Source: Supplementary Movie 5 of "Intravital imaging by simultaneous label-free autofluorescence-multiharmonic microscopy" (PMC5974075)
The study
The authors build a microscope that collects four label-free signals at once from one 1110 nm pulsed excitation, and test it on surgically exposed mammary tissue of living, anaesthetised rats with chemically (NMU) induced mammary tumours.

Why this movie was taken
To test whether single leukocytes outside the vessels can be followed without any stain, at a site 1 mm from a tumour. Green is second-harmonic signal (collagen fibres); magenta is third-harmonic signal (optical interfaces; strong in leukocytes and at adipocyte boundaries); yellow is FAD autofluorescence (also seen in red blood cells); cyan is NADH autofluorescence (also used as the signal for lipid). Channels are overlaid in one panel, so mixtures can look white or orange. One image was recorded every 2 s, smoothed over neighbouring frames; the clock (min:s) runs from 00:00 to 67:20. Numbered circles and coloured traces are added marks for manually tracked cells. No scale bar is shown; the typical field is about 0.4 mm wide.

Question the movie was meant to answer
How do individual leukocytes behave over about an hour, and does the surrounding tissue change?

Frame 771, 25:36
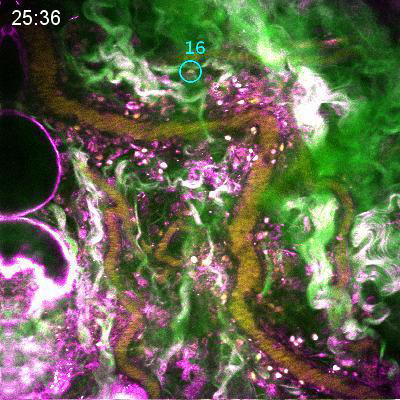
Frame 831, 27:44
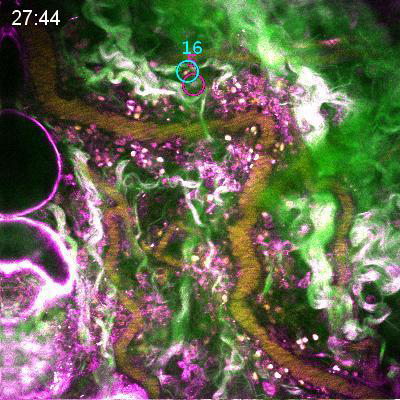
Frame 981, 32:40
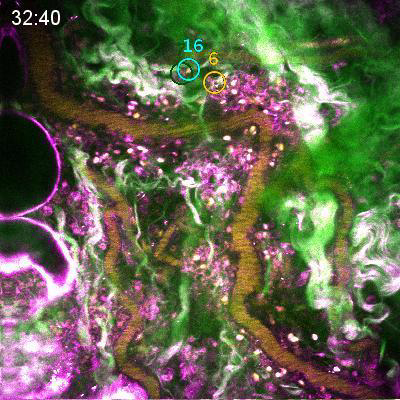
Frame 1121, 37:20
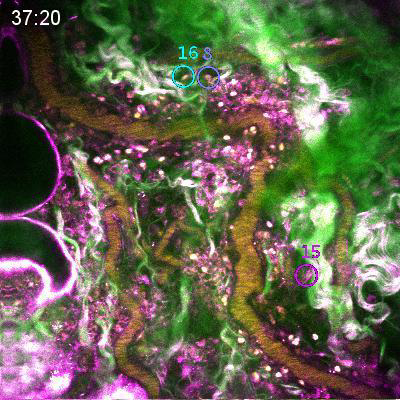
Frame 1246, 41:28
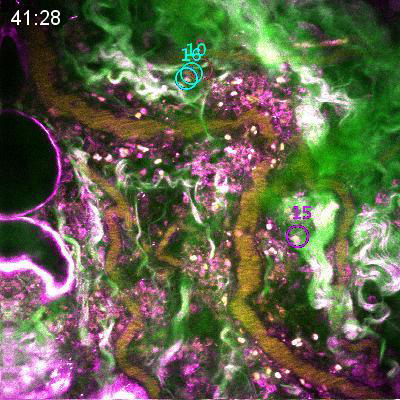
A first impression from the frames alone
A narrow row of leukocyte-like signal appears and stays aligned with a thin vessel. The frames show a slender streak, with strong third-harmonic signal plus autofluorescence, where the first frames show only collagen and a faint thin vessel. It is a small spot by about 25-28 min, a clear line by about 42 min, and holds its place and direction to 67:20. No note explains it. Inference: leukocytes, or leukocytes with stalled red cells, may have lodged single file in a capillary or lymphatic. That would be a lasting microvascular plug separate from the crowd at the bend. Leukocytes can plug capillaries in inflamed tissue, but seeing one form and persist without a stain would be useful. A fibre or cell sheet tilting into focus is the main alternative.

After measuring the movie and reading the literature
Blood cells jam in a capillary, then creep
Over an hour near a rat mammary tumour, one branch of a small forked vessel slowly fills with bright cells that move back and forth as one column and then creep about 15 micrometres towards the fork, while the other branch keeps an unchanged signal.

What could not be tested comes first: there is no plasma tracer, depth stack or cell label, so a complete stop of flow, its cause and the exact cell types remain open. This is one event in one vessel, with no independent repeat in four movies opened; Movie 4 is the same recording.

Within that limit the streak is real and lies in a blood vessel. The paper's own FAD/NADH image from the end of the movie shows it inside a yellow branch that continues on both sides and joins its neighbour at a fork. The mosaic of the site shows the same place. Of four thin vessels with a clean traced lumen, only this one changed: red signal rose from 48 to 134, while the others went 66 to 67, 108 to 105 and 61 to 56.

The first reader dated it too late and called it fixed. It starts to rise at about 10 minutes. From 33.6 minutes its two bright parts shuttle together along the vessel. Whenever both moved by a pixel or more they went the same way, in 14 of 14 intervals, and 19 of 19 in the raw movie; before the streak there is no such link. The tissue hardly moves. After 55 minutes the column creeps about 15 µm to the left, toward the fork. A fibre tilting into focus would not do this, although slow local focus change may add to the early brightening.

Two of my measurements went against me. A smooth orange interval at 31.5-33.4 minutes looked like returned flow, but pattern persistence did not fall, so I withdraw that. Persistence also rises in traces that merely cross other cells, so it is no proof of a stall.

The content probably includes leukocytes. The FAD/NADH image has no third-harmonic channel, yet the streak shows whitish grains like nearby leukocytes and unlike plain yellow vessels. Red cells are probably mixed in: part of the streak has a colour between the two, and red cells can give third-harmonic signal. The codec blurs movie colour at cell scale. Single-file arrival is not supported, since both parts brighten almost together.

Fig. 4b and Supplementary Figs 6 and 7 picture the end state without comment. Capillary stalling with leukocyte adhesion is known in brain. What is left is one unremarked, dye-free case beside a swarm. Next: the original four channels at full rate, a depth stack, a plasma dye and a leukocyte label.

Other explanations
1. Packed red cells only (about 25%). For: FAD-like signal (R-B) doubles, 21 to 42; red cells give resonant third-harmonic signal; a Movie 2 vessel shows magenta lines in an orange lumen. Against: whitish NADH-like grains without any third-harmonic channel.
2. Leukocytes in strict single file, added one by one (about 15%). For: width 3-5 µm. Against: both parts brighten gradually and 1.4 min apart, with no stepwise growth.
3. Vessel, fibre or sheet tilting into focus as the whole explanation (about 7%). For: a nearby dot fades by about 16 min and collagen similarity drops to 0.70-0.75; the streak's peak shifts up to 4.5 px across the axis. Against: joint sliding, steady other branch, no similar loss unique to this place (far collagen 0.57). Not second-harmonic dominated.
4. Leukocytes crawling outside the vessel (about 8%). Against: position in the lumen of a branch and movement as one column.
5. Lymphatic (about 3%). Against: the branch joins a red-cell-coloured vessel.

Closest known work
Nearest opened: PMC8962364, capillary stalling in mouse brain linked to leukocyte adhesion. Same: capillary held up, leukocytes involved. Differs: brain, OCT angiography and microspheres; not label-free, not near a tumour.
PMC4059650 (opened): label-free third-harmonic imaging of flowing red cells in capillaries. Same signal; differs, flow not stall.
PMC9879988 (opened): hemoglobin resonance of third harmonic in red cells. Same signal source; no stall found in the passages read.
Abstracts only, not opened: PMC7303150, PMC8754422, PMC10495839, PMC10237479.
What is left as new: one dye-free hour-long view of a column forming, shuttling and creeping in one branch of a forked vessel beside a leukocyte swarm. Seven searches found no match; that does not prove absence.

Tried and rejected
Brief return of flow at 31.5-33.4 min: withdrawn, persistence did not fall. Pattern persistence as proof of stall: not specific. One-by-one growth: not seen. Tissue drift as cause of joint motion: rejected. Whole-field focus jump: no step in the other branch or collagen. Regular rhythm: no single period dominates. Regular stacking: no stable spacing. Colour border at x 336: codec block edge. Central capillary colour reference: background box unsuitable, not used.

